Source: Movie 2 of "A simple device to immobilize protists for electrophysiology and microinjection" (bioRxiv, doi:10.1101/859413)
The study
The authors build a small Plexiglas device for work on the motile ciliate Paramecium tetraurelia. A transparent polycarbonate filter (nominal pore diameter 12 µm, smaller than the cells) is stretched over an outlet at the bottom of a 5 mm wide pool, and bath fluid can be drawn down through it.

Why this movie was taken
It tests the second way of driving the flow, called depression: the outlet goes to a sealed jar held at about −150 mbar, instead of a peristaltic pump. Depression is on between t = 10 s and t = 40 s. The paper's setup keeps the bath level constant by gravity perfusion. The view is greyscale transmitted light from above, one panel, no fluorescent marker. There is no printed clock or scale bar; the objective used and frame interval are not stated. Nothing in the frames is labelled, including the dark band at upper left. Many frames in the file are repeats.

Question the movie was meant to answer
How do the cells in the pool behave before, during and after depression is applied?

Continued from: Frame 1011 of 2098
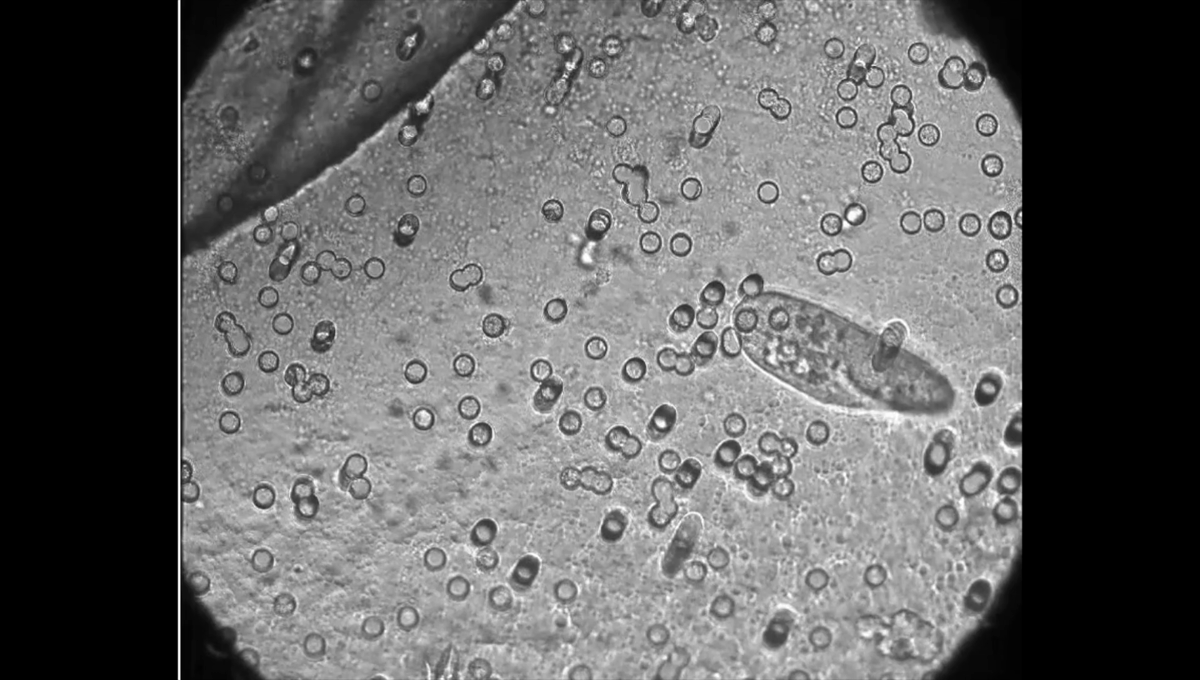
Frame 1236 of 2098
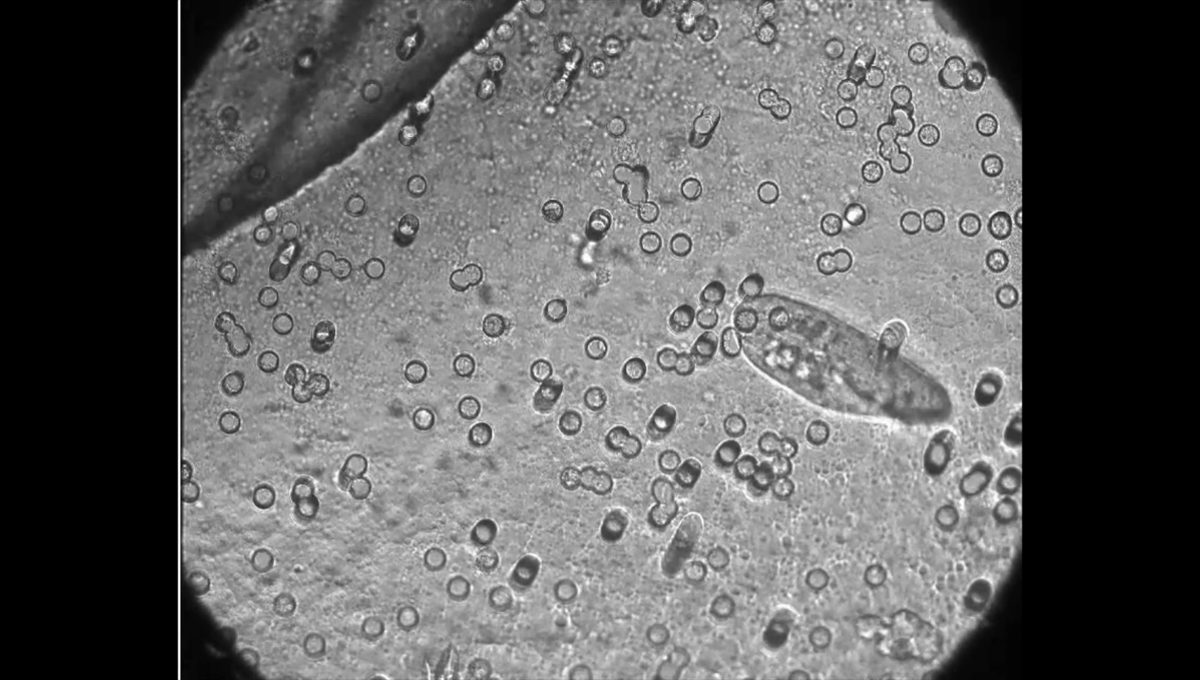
The suction still holds the first Paramecium: one end stays over the same pores throughout. The hold is nearly static at first, then the free end slowly swings about 5–8 µm on the pore scale, mostly in the last 50 frames, uncovering more of the large oblique pore. Its flank slides off that opening and the pale fold weakens, so the body is turning or changing shape slightly. The bright inclusions also shift a little against the outline. Cytoplasmic streaming, known in living Paramecium, could do this, but so could the change in pressing.

At about 30 frames per second, depression would end around frame 1200, so this late slackening, which begins within about ten frames of that time, may be the first sign of release. Ciliary thrust against a partial hold would also fit. The cell has not detached, so recovery is untested.

The body at the far corner does not lie still. It swings in and out of view every 55–60 frames, about 2 s, and similar bright inclusions return on each cycle. A cell caught beyond the field, with its cilia turning it about a fixed hold, would look like this; pulsing suction is less likely, because the first captive does not move in step. Elsewhere only faint, high shadows pass near the far edge.

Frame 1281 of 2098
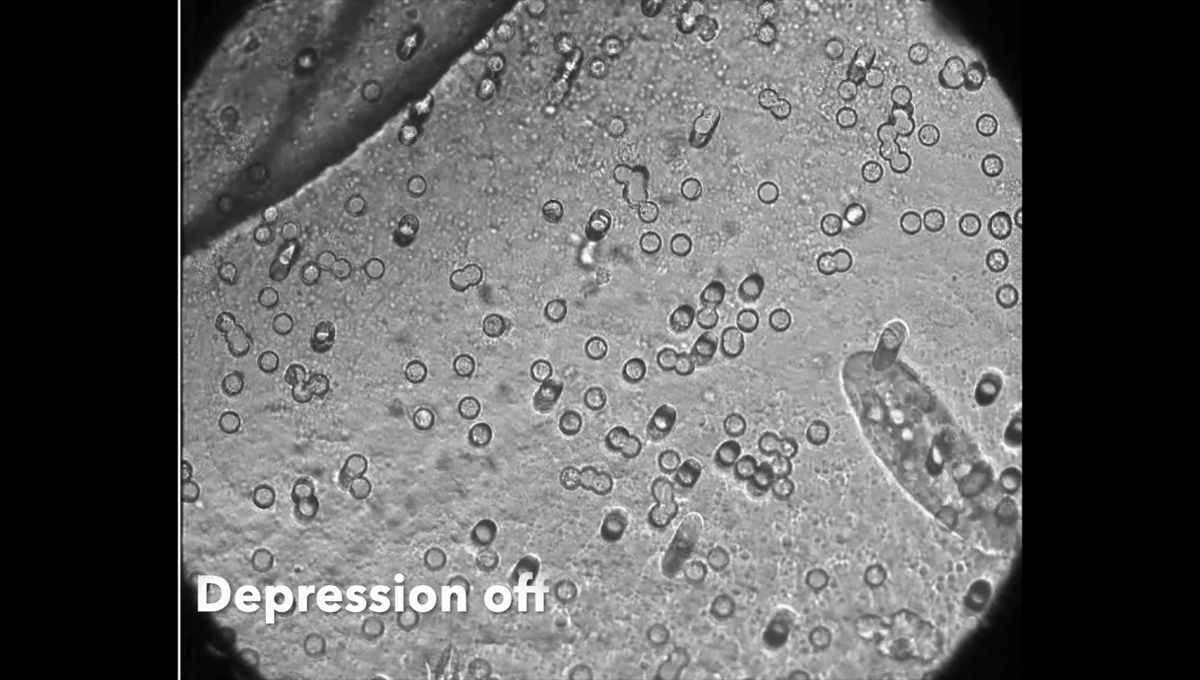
The Paramecium comes free of the filter once the suction is released, and probably swims off. As the caption announces depression off, it barely moves at first; then it pivots, its bright inclusions rearranging as if the body rolls, while the held end begins to slip over its pores. Within the next eight frames that end lets go and the cell travels about 60–70 µm, former free end leading, toward the edge of the field. That end also led when the cell arrived, so it is probably the front.

With flow into the covered pores falling, ciliary thrust could overcome the remaining hold. At about 30 frames per second, the cell moves at roughly 0.2–0.3 mm/s, plausible for a swimmer leaving a surface. Backflow could have helped lift it, but travel roughly along its own axis favours propulsion.

The pores it vacates are open, with no obvious cytoplasm left behind, and its outline looks intact. The body at the far corner is still in place, but its swing has quickened from about 55–60 frames per cycle to under 30. A weakening hold that lets cilia turn it faster would explain this. The delay fits pressure decaying gradually, and makes release likelier as the cause of the earlier slackening.

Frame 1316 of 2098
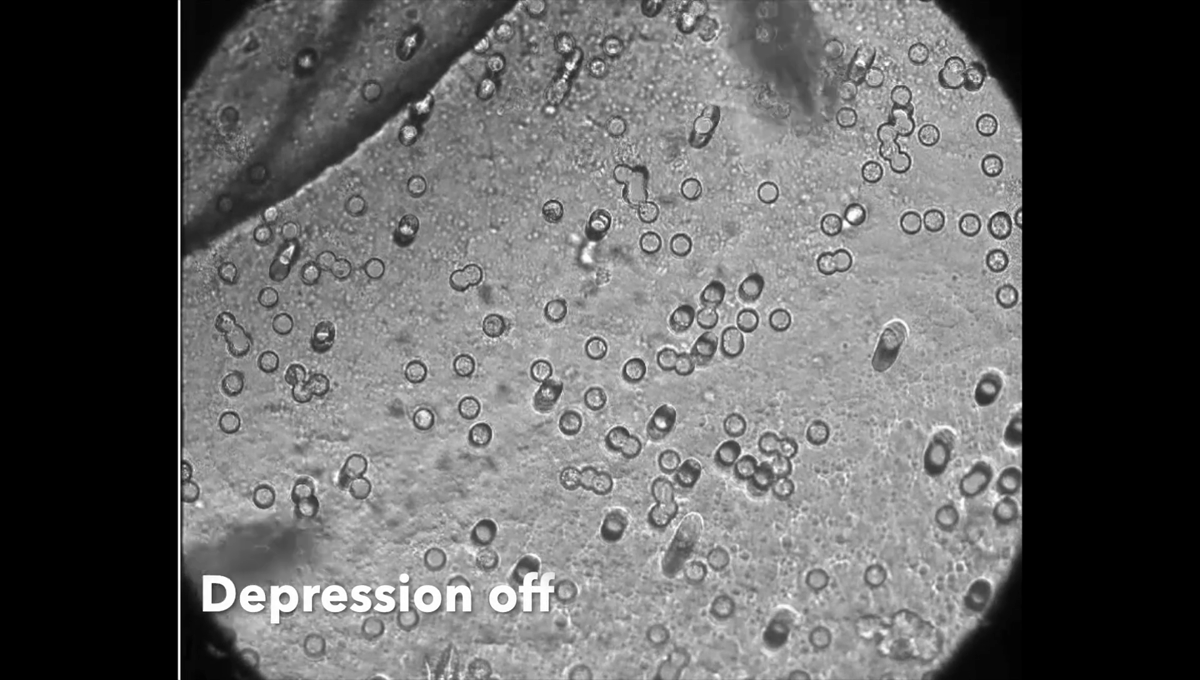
The Paramecium leaves the filter completely, but in stages rather than one smooth run. It first advances another 50–60 µm on the pore scale, then slows to a crawl over a cluster of large pores at the edge of the field, and within about five frames is gone. Residual flow into those pores may have checked it until ciliary thrust won out, though bumping the surface or turning would look similar. This stop-and-go travel fits an active swimmer better than steady backflow, strengthening the view that the cell still swims after capture. The part still in view looks intact until it goes, and the pores it covered are open.

The body at the far corner disappears at the start of this stretch, within about ten frames of the first captive letting go. Two holds failing almost together at separate places point to the falling pressure as the shared cause.

After a short empty spell, two blurred shadows, each about cell-sized, appear at opposite sides of the field within the last few frames. They are probably other Paramecium above the membrane, swimming rather than pinned, but one sighting gives no direction, and I cannot tell whether either is a released captive. No cell is now held in view.

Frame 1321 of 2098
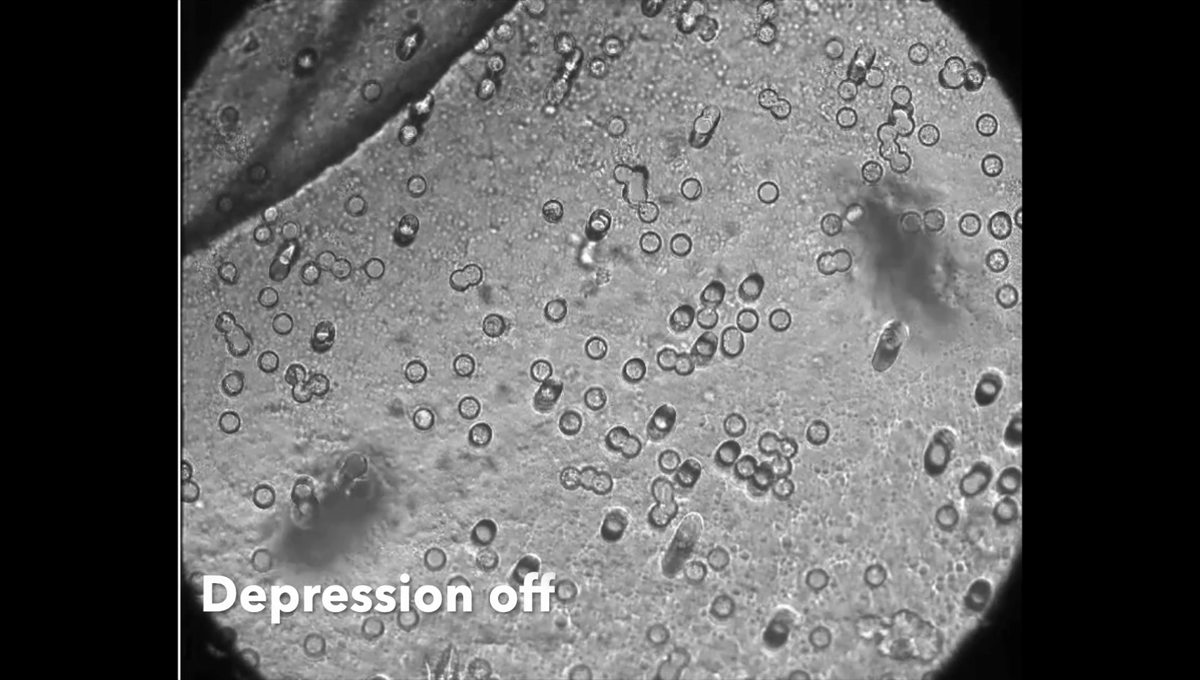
Two Paramecium are swimming over the filter after release, and this second sighting supplies the directions I lacked. Each blurred shadow, very probably the same cell as before, has moved inward from the edge of the field. The one from the far edge covers about 120–130 µm on the pore scale, roughly a body length, mostly along its own axis. The other covers only about 50 µm on a different heading, and its axis appears to have turned. Such unequal paths are hard to explain by one backflow or drift, so independent ciliary propulsion is the better reading. At the guessed 30 frames per second, the faster cell would make roughly 0.7 mm/s, within the known range, though repeated frames make this rough.

Both stay out of focus above the membrane and cross open pores without being caught, as expected once suction has decayed. Neither can be identified as the former captive, so they show normal swimming in the pool rather than its recovery specifically.

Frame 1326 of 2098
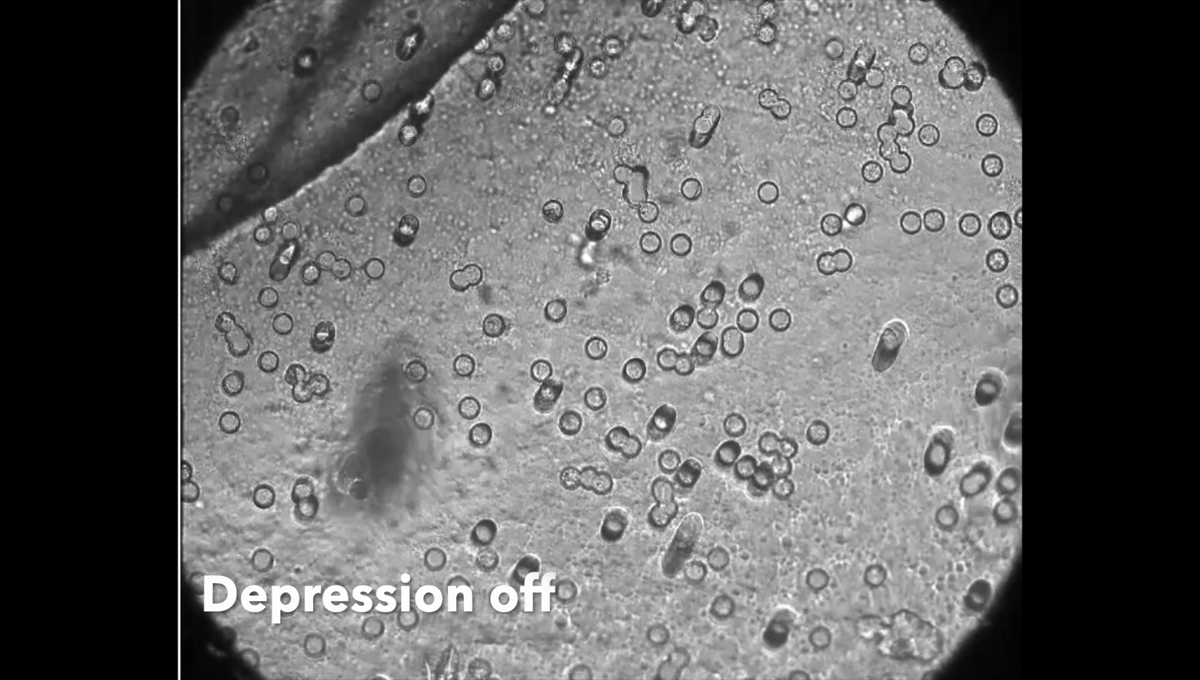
One Paramecium keeps swimming freely over the filter while steering onto a new heading. Its blurred shadow advances about 45–50 µm on the pore scale, similar to its previous step, and its long axis turns by roughly 25–30°, continuing the turn noted before. Helical swimming or uneven ciliary beating around the body could bend the path this way. An avoiding reaction would normally include backing, and none is visible, though repeated frames could hide a brief one.

The second Paramecium holds its course and swims out across the edge of the field: the last trace of its shadow lies there, straight ahead along its previous path, and then is gone. The pores it shaded are sharp and open again. Its step is about as long as before, so it keeps its speed over pores that are no longer drawing fluid strongly.

One cell turning while the other runs straight strengthens the case for independent swimming over a common drift. The remaining cell crosses open pores without stopping, so suction no longer visibly controls it.

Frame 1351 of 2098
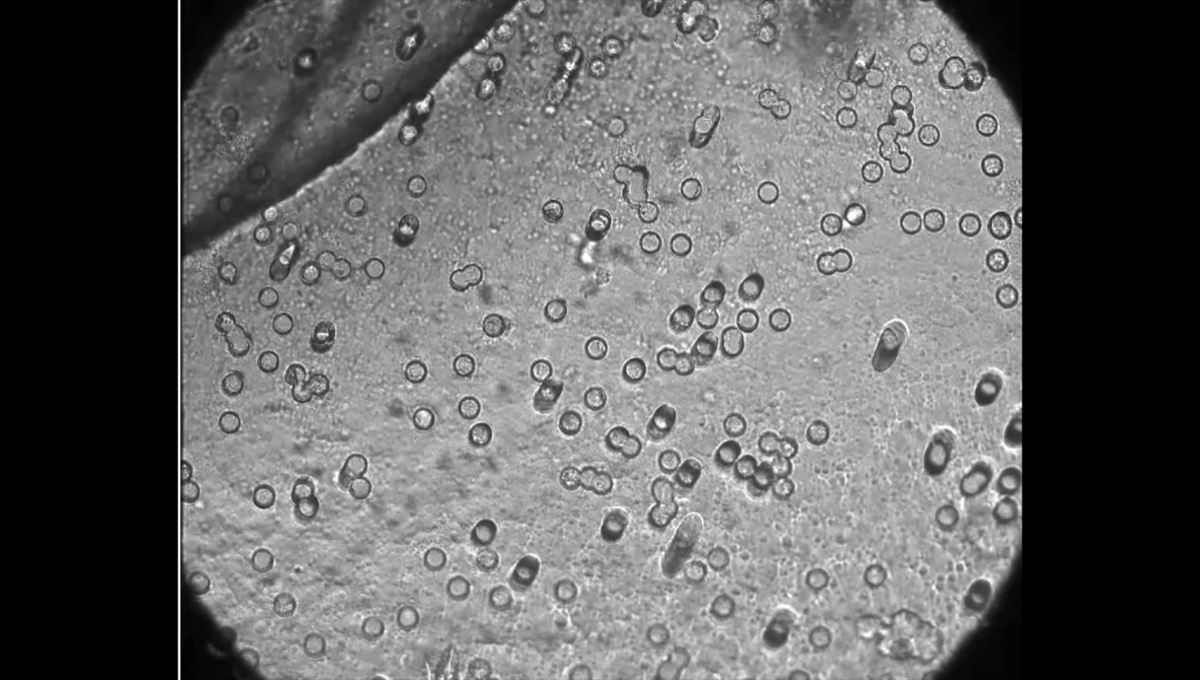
The remaining Paramecium swims on across the filter in one long curve and is now leaving at the far edge, where a faint shadow still dims a few pores. On the pore scale it covers over 300 µm, first slowly, then in longer strides. Its heading turns through about 60° in one direction, the body staying roughly aligned with its path. At the guessed 30 frames per second that is about half a millimetre per second, ordinary forward swimming.

No halt or backing appears, so a sustained ciliary turn fits better than an avoiding reaction. The body looks shorter near the end, about 85 µm against 120 µm before, as though it pitches out of the filter plane. Part of the curve could therefore be a helical path seen from above. Following the nearby dark band is possible, but the band's height is unknown.

The cell crosses many open pores without being caught, so no suction effect is visible. The fading caption uncovers only empty pores, with no captive left behind.

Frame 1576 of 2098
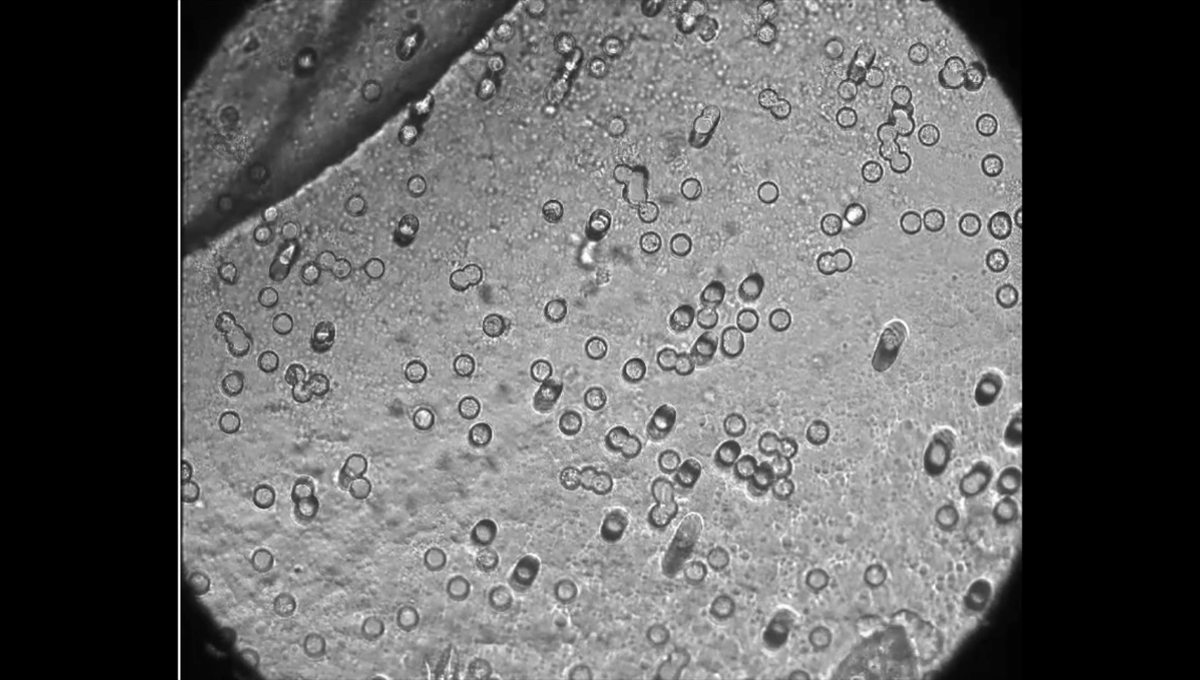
A Paramecium probes and then creeps along the filter without being held. The curving swimmer has left, and another blurred cell runs from the dark band along the far edge within about 20 frames. A sharp cell end then slides in over the large pores at the near edge, withdraws within about 25 frames, and re-enters further along on a new heading. If this is one cell, advance, retreat and a new direction match a mild avoiding reaction. It then turns along the margin, and its body, about 140 µm long on the pore scale, slides toward the next corner, where part of it still lies after a brief spell out of view.

It creeps at about 60–100 µm/s at 30 frames per second, well below free swimming. Pores and granular cytoplasm are visible together, so it is close to the membrane. In P. caudatum, cilia touching a wall appear to stall and sliding is slower than swimming (PMC6284593), which probably explains part of this pace. Weak residual flow could also slow it, but it passes many pores without anchoring.

The released captive left near these large pores, so this could be the same cell, but identity is unproven. Its intact outline and sustained travel show a healthy cell near the filter after suction.

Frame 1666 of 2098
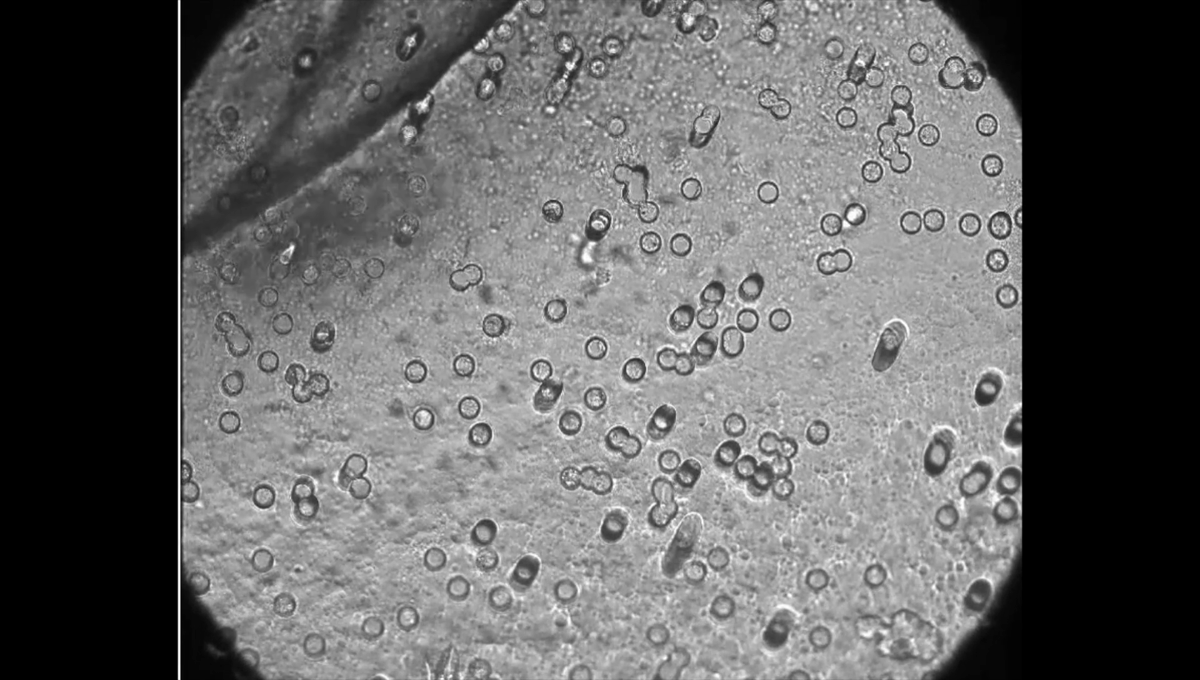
The pool continues in its freely swimming state after suction, with one Paramecium leaving the filter surface and another passing above it. The creeping cell almost slips out of view within 15 frames. By 15 frames later a sharp cell end lies further along the same margin, over an oblique pore about 60 µm from its last position on the pore scale, then is gone. If this is the same cell, it kept roughly its slow surface-gliding pace and crossed another open pore without being held.

The membrane then stays empty for at least 30 frames, until a broad blurred shadow enters from the edge of the field and runs alongside the dark band within the last ten. At about 150 µm long, enlarged by defocus, it fits one cell well above the filter, moving along its long axis, which lies parallel to the band. The pores beneath fade but keep their places. So rapid an arrival suits ciliary swimming. No cell is held, and nothing suggests renewed downward flow.

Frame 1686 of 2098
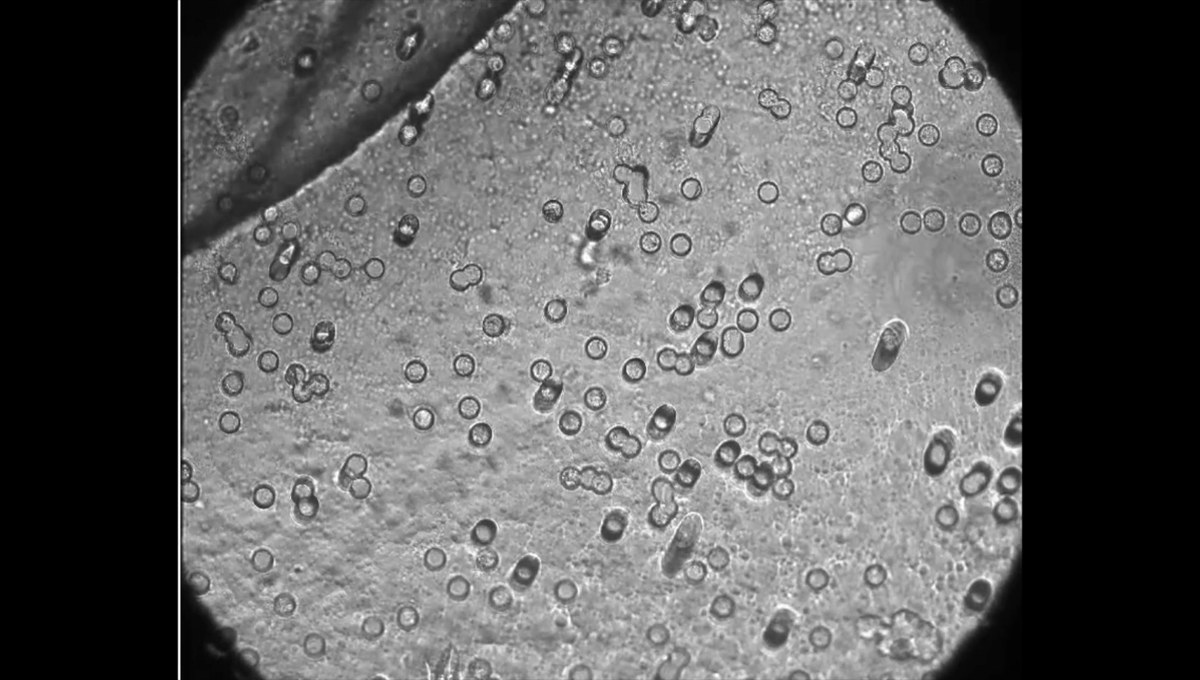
A Paramecium crosses freely above the filter, probably climbing away from it as it goes. The same broad shadow leaves the dark band and travels about 250–270 µm on the pore scale in the first ten frames, curving gently toward the edge of the field. At 30 frames per second this is about 0.8 mm/s, ordinary fast forward swimming, which supports a cell driven by its own cilia.

The shadow is darkest early on, then fades steadily while its advance slows near the edge. Its trailing side, still well inside the field, slows too, by more than half, so leaving view does not explain all of it. Pitching upward would explain both changes, since rising adds defocus and shortens the travel seen from above. The cell is also beginning to turn toward the far side, which could account for part of the slowing.

I see no backing, and every pore it passes returns sharp and empty, so no downward capture is evident well after suction ended.

